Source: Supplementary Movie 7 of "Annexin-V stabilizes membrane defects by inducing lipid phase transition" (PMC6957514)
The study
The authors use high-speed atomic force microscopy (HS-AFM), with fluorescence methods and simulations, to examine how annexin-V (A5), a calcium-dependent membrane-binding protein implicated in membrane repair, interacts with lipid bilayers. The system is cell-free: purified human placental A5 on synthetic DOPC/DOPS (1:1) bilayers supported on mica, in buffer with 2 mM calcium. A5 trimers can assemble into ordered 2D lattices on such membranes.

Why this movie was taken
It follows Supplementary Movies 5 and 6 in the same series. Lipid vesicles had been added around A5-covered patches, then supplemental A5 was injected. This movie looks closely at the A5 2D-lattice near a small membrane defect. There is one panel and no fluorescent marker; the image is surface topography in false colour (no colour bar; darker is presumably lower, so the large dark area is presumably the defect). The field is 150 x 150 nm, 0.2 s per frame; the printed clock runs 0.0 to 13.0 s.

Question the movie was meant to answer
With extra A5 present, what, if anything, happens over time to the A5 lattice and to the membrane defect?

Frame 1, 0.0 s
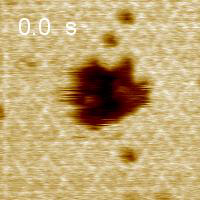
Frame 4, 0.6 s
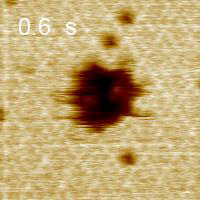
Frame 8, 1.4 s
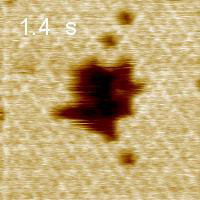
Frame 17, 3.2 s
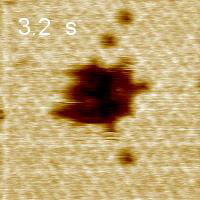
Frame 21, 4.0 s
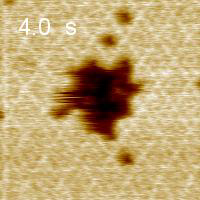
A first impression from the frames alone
The rim behaves as if the number of trimers were nearly fixed, despite free annexin-V. The frames show many gains and losses, yet the notes' protein-free area stays at 2,100-2,530 nm² with equal early and late means. With a unit cell of roughly 450 nm² on the printed scale and three trimers per cell, that range is only about three trimers around a mean near fifteen (my estimate). Paired gains and losses recur (for example at 11.4-12.4 s). Inference: on this time scale trimers mostly move among sites while membrane-bound, and net exchange with solution is slow. The supplemental protein then seems neither to grow nor to fill the lattice here.

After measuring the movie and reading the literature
Trimers shuffle around the gap, number nearly constant
Around one small hole in an annexin-V lattice, individual protein sites filled or emptied about seven times a second, yet the total number filled varied far less over 13 seconds than it would if the sites changed independently.

Annexin-V trimers form a honeycomb with an extra trimer in each cell, and here that lattice encloses a small dark gap. The first reader proposed that the rim's trimer number is nearly fixed although single sites keep changing. What would prove the second half, that exchange with solution is slow, cannot be run here: washout, a concentration series, labelled trimers or a second enclosed gap. The claim below is for one gap, 66 frames.

The observation holds. The gap equals 15.2 missing trimers, SD 0.51. The printed scale seems about a quarter too large, but trimer counts are unaffected. Fifteen sites switch, with 46 gains and 46 losses. Their total varies 0.44 as much as independent sites would (p=0.0008), or 0.24 with partial occupancy counted. A Markov null, levelling correction and removal of any one site leave this standing. The total does not wander: its mean squared change is flat from one to sixteen frames while the single-site sum more than doubles. Random exchange of 0.3 per second or more is hard to reconcile with this, against seven switches per second. The reader's refutation criterion is not met.

Several results cut the other way. Exact balance within single steps is no better than chance at the middle threshold (9 of 30), although it is at the two others, and six steps show net jumps of two or more. Neighbours also change together more than expected. Site count drifts up slightly. So conservation is statistical, not shown event by event.

The best account is a membrane-bound set of trimers redistributing among more sites than it can fill. Sites 93 and 113 swap and swap back, twice, and 43 and 44 swap four times in succession, but no molecule was followed. Separate parts of the rim compensate, more clearly in slow levels than in frame changes. A conserved lipid hole with protein following its edge is not excluded, since core and gap areas correlate; emptied sites nevertheless look like membrane.

No other movie repeats it. Movie 1, facing free membrane, shows no short-time suppression but some slow compensation; Movie 6 was unusable.

The paper reports rearrangement at borders without resealing and shows three outlined frames, with no count. Fast diffusion of bound A5 is known. What remains new is the number statistic for this rim: a modest, expected kind of result, useful because it warns that border rates at an enclosed defect may report redistribution and not binding.

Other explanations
1. Conserved lipid area, with A5 tracking a reshaping hole, about 20%. For: the paper says lattice needs bilayer; the dark core area rises with A5-free area (correlation 0.29-0.69 by threshold; slope 0.35), and the right core half correlates 0.52 with emptiness of the other (non-left) rim groups. Against: the left core half correlates only 0.22 with left-rim emptiness; early/late core overlap is 0.88; emptied rim sites mostly have grey 48-68, like isolated vacancies (66), not core (8). Tip convolution could give the correlations. Not excluded.

2. Local exclusion between adjacent sites while open to solution, about 12%. For: within-group ratios are about 0.6 in three of four groups. Against: separate rim parts compensate as well, though part of that comes from a few slow switches.

3. Independent sites with chance compensation, about 4%: p 0.0008-0.005, in one short movie.

4. Image levelling or thresholding alone, about 4%: mean of 98 full sites varies 0.98 grey and correlates -0.46 with N; correction leaves 0.27.

Tip-driven hopping is a possible cause of moves (line streaks on the left rim) and would still conserve number; untested.

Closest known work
Nearest: PMC6957514, the source (opened in passages). Same: rearrangement around the defect, no resealing, no FRAP recovery of the lattice. Left as new: the fluctuation test showing that the total occupancy of one enclosed rim is sub-independent.

PMC6255864 (opened in passages): fast 2D diffusion and oligomerisation of membrane-bound A5, which makes redistribution expected; no enclosed-rim number test in what I read.

PMC8217563 (opened in passages): identifies holes as non-p6 trimer vacancies and notes A5 does not grow over bilayer defects; no site kinetics in what I read.

PMC9778525 (opened in passages): non-p6 trimers and lattice stability; no number statistics in what I read.

PMC9799019 (abstract only): back-and-forth vacancy hopping in colloidal crystals.

The earlier HS-AFM annexin paper on the second time scale was not retrieved, so it is untested.

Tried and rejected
Square-patch variance depended on patch size (1.62 to 0.59), so lattice sites were scored instead. The first drawing of three-fold sites used the wrong basis and was corrected before scoring. Neighbour covariance does not explain the suppression (neighbours -0.04, others -0.76), so a pure nearest-neighbour-swap account was dropped. Step-by-step exact balance was tried as a sharper claim and rejected: it depends on threshold. Movie 1 with fine sectors is inflated by shared edges. Movie 6 was rejected as unusable. One Movie 1 script ran out of memory and was rerun.

